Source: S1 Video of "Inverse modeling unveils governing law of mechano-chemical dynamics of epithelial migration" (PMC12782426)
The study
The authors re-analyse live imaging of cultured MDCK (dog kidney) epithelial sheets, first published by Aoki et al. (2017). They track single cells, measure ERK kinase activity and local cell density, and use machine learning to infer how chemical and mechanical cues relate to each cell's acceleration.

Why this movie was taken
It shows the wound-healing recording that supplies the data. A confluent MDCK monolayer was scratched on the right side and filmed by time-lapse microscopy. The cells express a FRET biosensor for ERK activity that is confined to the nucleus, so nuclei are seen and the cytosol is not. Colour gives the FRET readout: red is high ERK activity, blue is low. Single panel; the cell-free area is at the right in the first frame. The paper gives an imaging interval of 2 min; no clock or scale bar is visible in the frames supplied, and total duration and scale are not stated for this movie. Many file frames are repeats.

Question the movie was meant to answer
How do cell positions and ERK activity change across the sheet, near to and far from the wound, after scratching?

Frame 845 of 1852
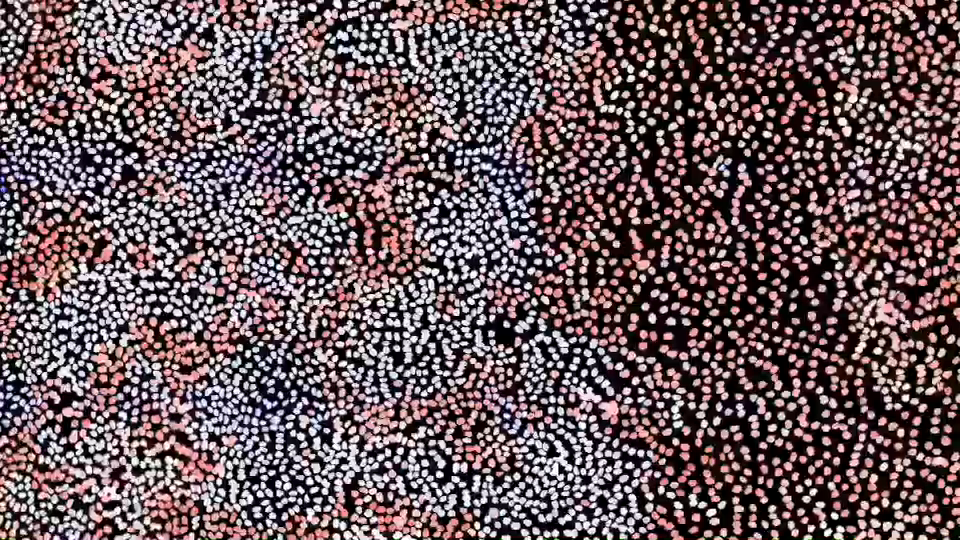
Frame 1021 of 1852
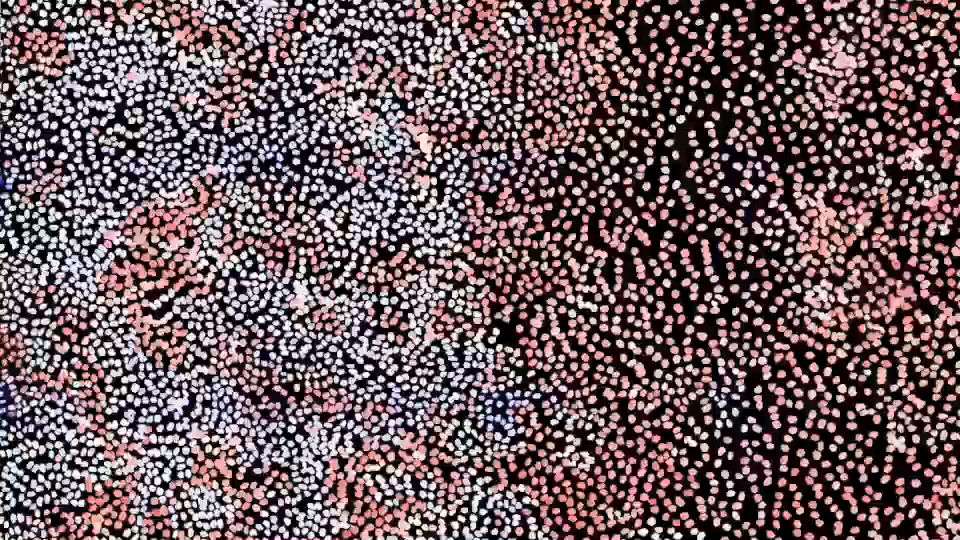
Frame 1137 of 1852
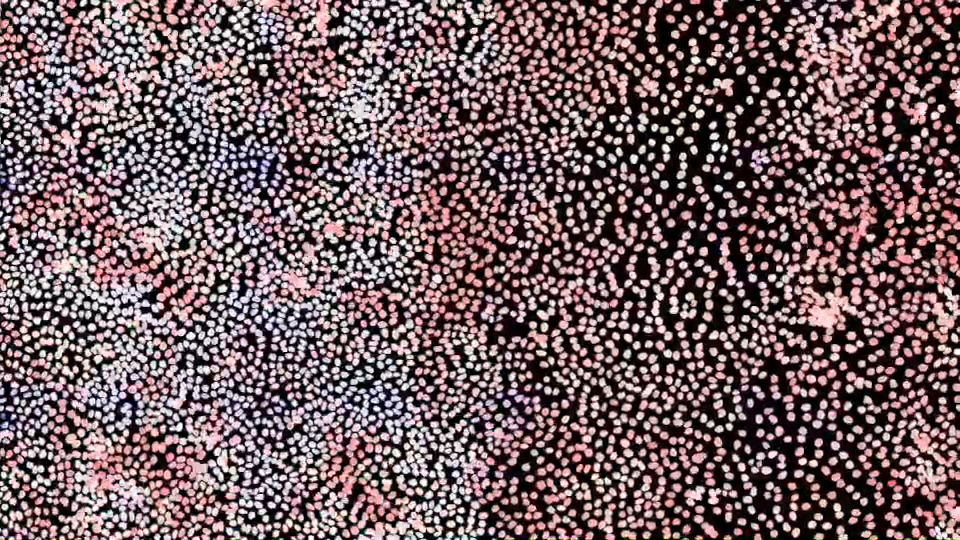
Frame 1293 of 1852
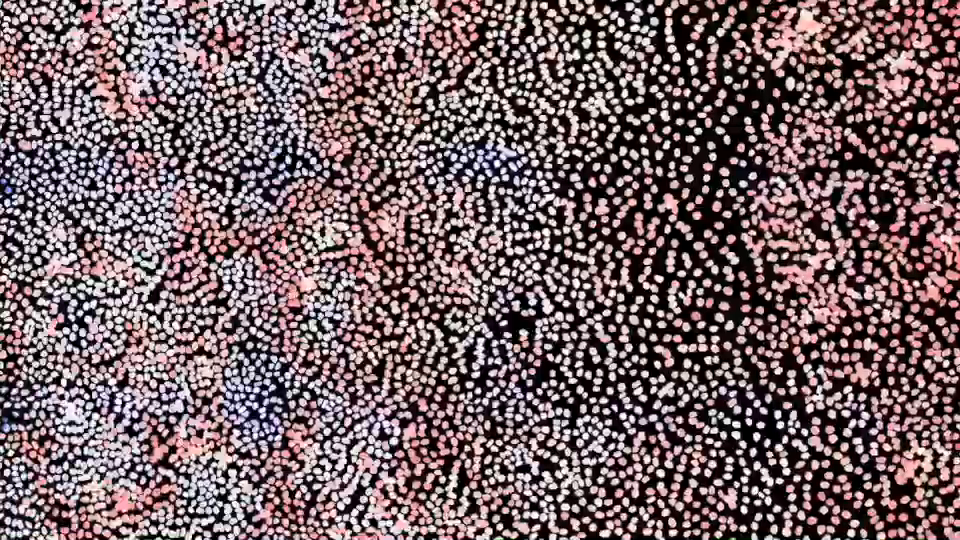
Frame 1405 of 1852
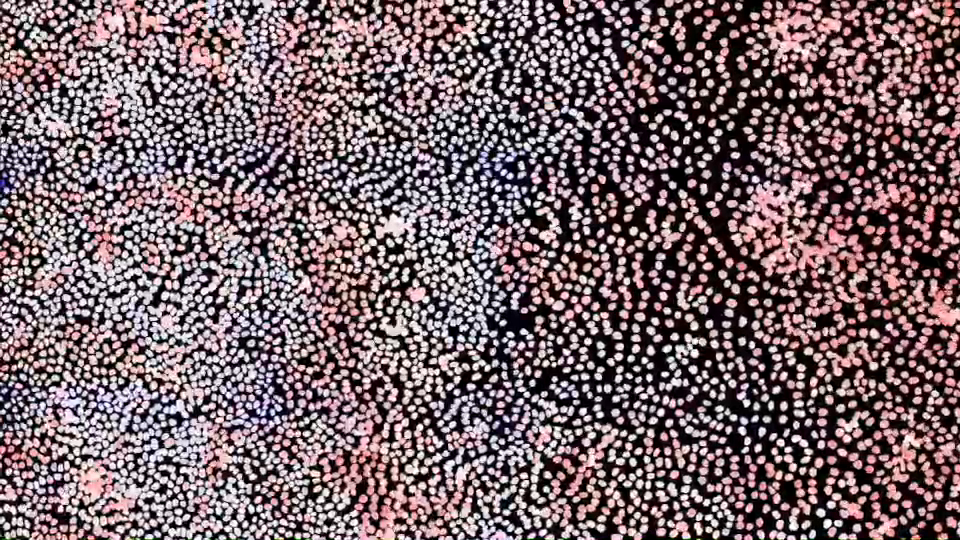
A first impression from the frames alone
The thinnest tissue becomes an interior belt, like a standing rarefaction, and not the rows nearest the wound. Seen: in the first third, spacing broadly increases toward the wound. From roughly frame 740 the widest nuclear spacing lies in a belt inside the sheet, with denser, clumping cells on its wound side and crowded cells behind. The belt stays at roughly the same place (for example 951, 1268, 1405, 1532, 1849), although its width changes. Inference: if cells move wound-ward through it, each thins on entering and recompacts on leaving, so the belt is a property of the flow rather than of particular cells. Wound-side cells may slow down, proliferate, or have met an opposing edge outside the field. A simple picture of leaders stretching followers does not predict an interior density minimum.

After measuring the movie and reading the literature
Healing cell sheet thins, then packs again
In one film of a healing kidney-cell sheet, the sparsest tissue ended up as a band inside the sheet, and most tracked cells that reached it first spread apart and later crowded together again.

What could not be tested comes first. There is one movie, no control, no wider field and no mitosis count, so the cause of the pattern is open. Nuclear bookkeeping does not settle division: for frames 921-1241 at x 780-860 the net change goes from -0.22 to +0.12 per cell per 100 frames depending on the detector.

What is seen is a change in the shape of a healing sheet. At first, density falls steadily toward the free edge. Later the sparsest tissue is a belt inside the sheet, with 60-70 nuclei per 10,000 pixels between deep tissue at 110-160 and a wound side at about 75-98. The wound side is denser than the belt in five or six of six bands at every time sampled from frame 1001 to 1801, but in only one of six at 741. Four detector settings agree at frames 1001-1401; after 1600 the strictest one no longer shows it.

Cells chosen only by starting position behind the edge thinned and then recompacted in 119 of 167 and 110 of 157 cases, compared with 107 of 508 and 133 of 581 deep cells. A later cohort did so in 65 of 130. These counts cover cells that could be followed; 39-42% of each cohort was lost. They support the reader's inference for most cells, not for every cell.

Two results narrow the 'standing' picture. Cells that stayed behind the old edge recompacted about as much as cells that crossed it, though few were followed, so part of the recompaction is the dense zone spreading into the belt over time. And after frame 1361 the wound side moves faster than the belt yet is denser, which flow alone would undo. A net gain of nuclei at x 780-860 in frames 1241-1601 appears in all four settings, so division may help there; further right the balance is negative after 1601.

The likely course is early stretching, then slowing on the wound side (1.03 to 0.30 px per frame) with crowding behind it. An opposing sheet, local growth or a scratch mark on the surface could each cause the slowing. No long track enters from the right, and the match to the old wound edge is not specific.

The main figures, S1 Text and text read do not report the belt; S1-S6 Figs were not available. The nearest opened work, PMC7498264, already shows interior density minima in expanding MDCK tissue, explained by flow and proliferation. What is left is a belt-shaped case behind a scratch, with same-cell tracking, in one film.

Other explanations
1. Opposing sheet met outside the field, sending compaction back (about 0.4 as cause of slowing; untested, needs a wider field). For: slowing starts on the wound side and moves inward. Against: 0 long tracks enter from the right edge and 415 exit; only 23 of 774 right-margin tracks moved leftward by over 5 px.
2. Local crowding by division at the wound side (about 0.35; untested, needs mitosis counts). For: net nuclear gain in 1241-1601 at x 780-860 in 4/4 settings. Early phase undecided, late phase negative further right.
3. Substrate mark of the scratch (about 0.12). For: the dense ridge lies near the frame-1 edge, half-rise from +29 to -33 px relative to it over frames 921-1721, with the same direction of tilt, while cells there move forward. Against: cells recompact before reaching the edge; other tilts of the same sign fit as well, and only the mirror image is consistently worse; any front-parallel structure shares the tilt. Needs substrate imaging or barrier-removal controls.
4. Overlap or detection artefact (about 0.05 for frames 1001-1401, about 0.2 after 1600). For: strictest detector gives 0.94 from 1601; clumps on the wound side. Against: Voronoi quartiles shift; 4/4 detectors agree earlier.
5. Same cells stay in the belt throughout: not a full account, as 39-64% of tracked ones leave, but many do stay for long.

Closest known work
Nearest: PMC7498264 (opened): freely expanding MDCK tissues; a persistent interior density minimum in small tissues (n=11), reproduced by the continuity equation from measured flow plus proliferation. Same: interior minimum from flow plus growth. Differs: centre of a circular tissue, linked with vortices. Left as new: a belt behind a scratch edge, with same-cell thinning then recompaction shown by tracking, in one movie.
PMC9276766 (opened): colliding MDCK sheets with velocity and density kymographs; flow reverses after collision and boundaries move down density gradients. Differs: here mean flow stays outward and no collision is in view.
PMC5990758 (passages opened): MDCK strips; density increases away from the front and velocity depends on density. Differs: here the denser wound side is later the faster.
PMC7892579 (passages opened): the authors' ERK-density-velocity model; no such belt in the passages read.
PMC13404738 (abstract in search only): millimetre gap closure with tissue-wide extension-contraction; untested lead.

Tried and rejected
- Duplicate frames: consecutive kept frames all differ. Drift: deepest columns average near zero velocity.
- Clumps as sole source: not supported, though they contribute.
- My earlier claim that first-phase recompaction is not due to division: withdrawn, since the balance changes sign with the detector.
- My belt-selected 90-94% figure: selection at the minimum inflates it; without selection it is 70-71% (119/167, 110/157), and 50% (65/130) for the latest cohort.
- Full-transit tracks (x<730 to x>830): 20, 0 and 11 cells, too few.
- Old-edge registration did not beat other tilts.
- ERK colour: wound side redder than deep tissue late (display R/B 1.16-1.19 vs 1.02-1.07, frames 1201-1801), a display value only, so no mechanism drawn.
- A check failed on a coding error and was rerun as a check.

